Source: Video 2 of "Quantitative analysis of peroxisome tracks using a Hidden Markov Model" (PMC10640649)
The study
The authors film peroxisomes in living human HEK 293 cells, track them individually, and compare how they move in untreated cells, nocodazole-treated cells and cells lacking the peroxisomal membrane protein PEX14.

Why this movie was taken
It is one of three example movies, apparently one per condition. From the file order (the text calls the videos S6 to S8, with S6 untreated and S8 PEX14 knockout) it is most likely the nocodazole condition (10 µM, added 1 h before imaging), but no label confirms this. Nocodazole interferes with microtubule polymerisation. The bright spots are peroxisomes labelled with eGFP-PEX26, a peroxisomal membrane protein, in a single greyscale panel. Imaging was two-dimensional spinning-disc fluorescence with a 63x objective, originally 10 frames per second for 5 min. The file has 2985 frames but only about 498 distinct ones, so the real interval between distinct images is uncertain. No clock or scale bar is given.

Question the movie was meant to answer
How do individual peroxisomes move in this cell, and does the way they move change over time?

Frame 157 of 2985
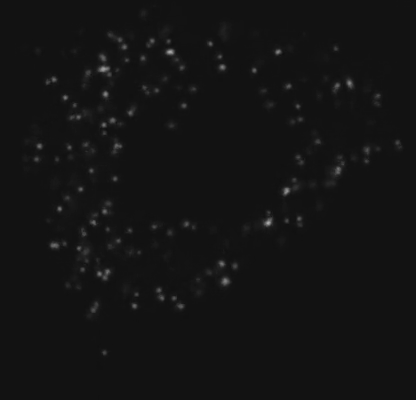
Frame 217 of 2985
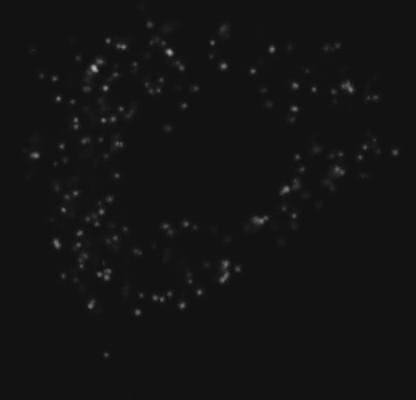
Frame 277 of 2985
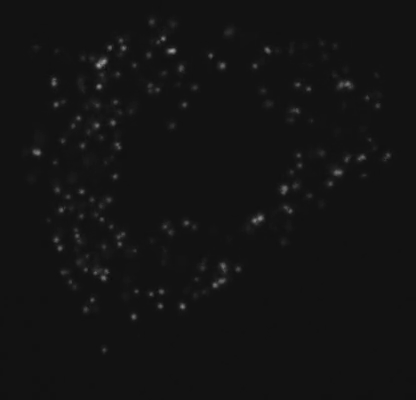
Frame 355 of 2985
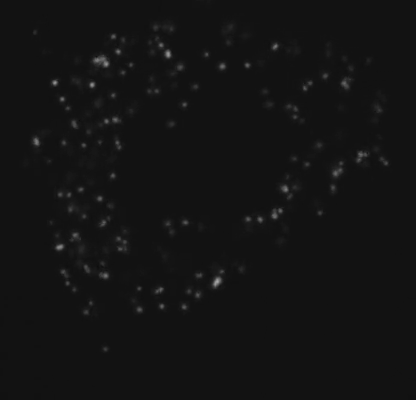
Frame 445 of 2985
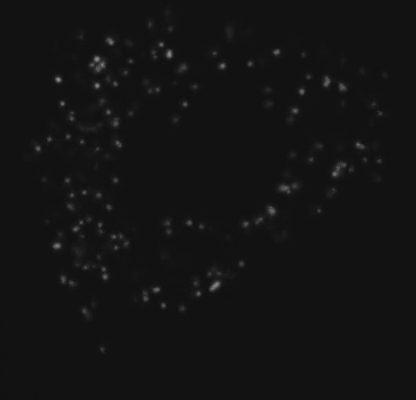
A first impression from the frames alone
The dim oblique line along the nuclear border reappears on the same axis over most of the movie, often with a brighter head. Frames: the summary dates this structure to 1681-2406, but similarly oriented elongated signal is visible there earlier (157-217 faintly, 925-938 as a clear elongated body, 1193-1364 as a bright spot with a dim tail). It is visible again at 1681-1960, 2301, 2386-2437 and possibly as a loose row at 2812-2815. At 1193, 1303 and 2386 a compact brighter spot sits at one end of a dimmer extension, unlike a row of equal neighbours. Established: peroxisomes can form thin membrane protrusions, and a membrane marker such as PEX26 would show them. Inference: either one peroxisome repeatedly extends and withdraws a protrusion, or a fixed narrow channel or fibre along the nuclear envelope lines organelles up. If microtubules are disrupted, the fixed axis needs another support.

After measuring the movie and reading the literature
Dim line by nucleus is probably lined-up peroxisomes
In one cell, a dim slanted streak beside the nucleus does come back several times, but it follows the nuclear edge and is usually better described as a few separate blurred organelles than as one organelle repeatedly putting out and pulling in an arm, although one short smooth episode stays undecided.

The first reader saw a dim slanted line at the nuclear edge that returns on one axis, often with a bright head, and proposed either one peroxisome extending and withdrawing a protrusion or a fixed fibre or channel. Without a z-stack or cytoskeletal label the cause cannot be tested here. What follows is one site in one cell.

Seen: a dim slanted signal recurs there. In six windows free of the bright head, a few separate blurred spots describe it decisively better than a rod in 69 of 83 frames; the rod wins decisively in 1, and 13 are undecided. Separate spots are also visible by eye before and after the smoothest episode.

That episode, file frames 1241-1346, speaks less clearly. The signal is about 17 px long and 5.9 px wide, against 4.2 px for isolated spots. Beads win in 13 of 22 frames and 9 are undecided. If beads must be in focus, the rod wins 18 of 22. Four blurred synthetic beads were mistaken for a rod in 12 of 20 trials, and the summed signal fits either one ordinary peroxisome or about three dim ones. A single tubular peroxisome remains possible, and an uneven tube could also be fitted as beads.

The head and tail touch in many early frames: a clear dip appears in 8 of 17 (1156-1236), then 17 of 22, then 10 of 10. The head follows its own track, and different spots act as head at other times. A protrusion that came off is not excluded by this, but repeated extension and withdrawal by one organelle is not shown.

The axis is that of the nuclear edge, not one fixed line. The tangent is 58-63 degrees low on the border and 44 higher; the streak measures 52-65 and later 37-51. Smooth streaks elsewhere at the border also follow it, but ordinary neighbouring spots do so only weakly, and hits at this site are a median 17 degrees off. Confinement beside the nucleus is my inference; a tangential support is untested.

The detector finds similar streaks elsewhere in this cell and in both other movies, though recurrence at a nuclear border was not tested there. Nothing links the streak to nocodazole, and the condition of this file is itself unlabelled.

The source paper's four figures and all supplementary figures concern tracks and density, not shape. Protrusions and elongation after microtubule loss are known (PMC5888202; PMC5539279). A z-stack with a sharper membrane image during a smooth episode would decide between tube and beads.

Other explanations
(a) One tubular peroxisome along the border, at least in 1241-1346: about 22%. For: smooth signal, steady sum, rod preferred with fixed bead width, elongation known after microtubule loss. Against: wider than a spot; beads decisively preferred in 13 of 22 frames once width is free; spots before and after.
(b) One peroxisome repeatedly extending and retracting a protrusion from the head: about 8%. For: head and tail touch in about half the frames of 1156-1236 (dip in only 8 of 17). Against: dip in 17 of 22 and then 10 of 10 frames; head has its own kymograph track; different spots serve as head.
(c) A fixed fibre or channel: about 10% as an addition to the main explanation, not exclusive. For: smooth streaks near the border lie along it (21 of 25 within 30 deg, including this site, versus 35-44% farther out). Against: position and angle shift; no label; hits are repeated in time, not independent.
(d) Compression or image averaging: may add smoothness, not the sole cause; the 90 ms exposure makes within-frame motion blur unlikely unless exported images were averaged. Other causes about 5%.

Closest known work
Nearest opened: PMC5888202, live imaging of peroxisomal protrusions, straight and sometimes quickly retracting, in PEX5-deficient fibroblasts with peroxisomal MIRO1; it also states that microtubule-depolymerising drugs promote elongation. Same: elongated peroxisomal membrane, possible without microtubules. Differs: protrusions clearly emanate from a large body and follow microtubules.
PMC5539279 (opened): rotenone elongates and clusters peroxisomes in fixed COS-7 cells, similar to nocodazole. Differs: hours of treatment, no border alignment.
PMC8853631 (opened at passages): review of protrusion, elongation and division.
PMC4467191 (abstract only): beads-on-a-string peroxisomes when fission is blocked. PMC2975642 (abstract only): RhoA and actomyosin association.
Left as new: only the recurrence of tangential streaks at one nuclear border in one cell, without a shown mechanism. Six searches found no report of that.

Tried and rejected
Fixed-width spot fit: favoured the rod in 1241-1346 (18 of 22), unfair to defocused beads; with free width 13 of 22 favour beads and 9 are undecided. My earlier statement that intensity falls almost to background between head and tail is withdrawn as a general claim: a dip of 50% or more occurs in only 4 of 22 frames. Hand-drawn profiles at 2301 and 2316 missed the line centre and were not used. The smooth-line detector does not mark this as a special site: other grid cells score more (28, 17 and 14 hits against 9). Brightness cannot choose between one peroxisome and about three dim ones (264 each).

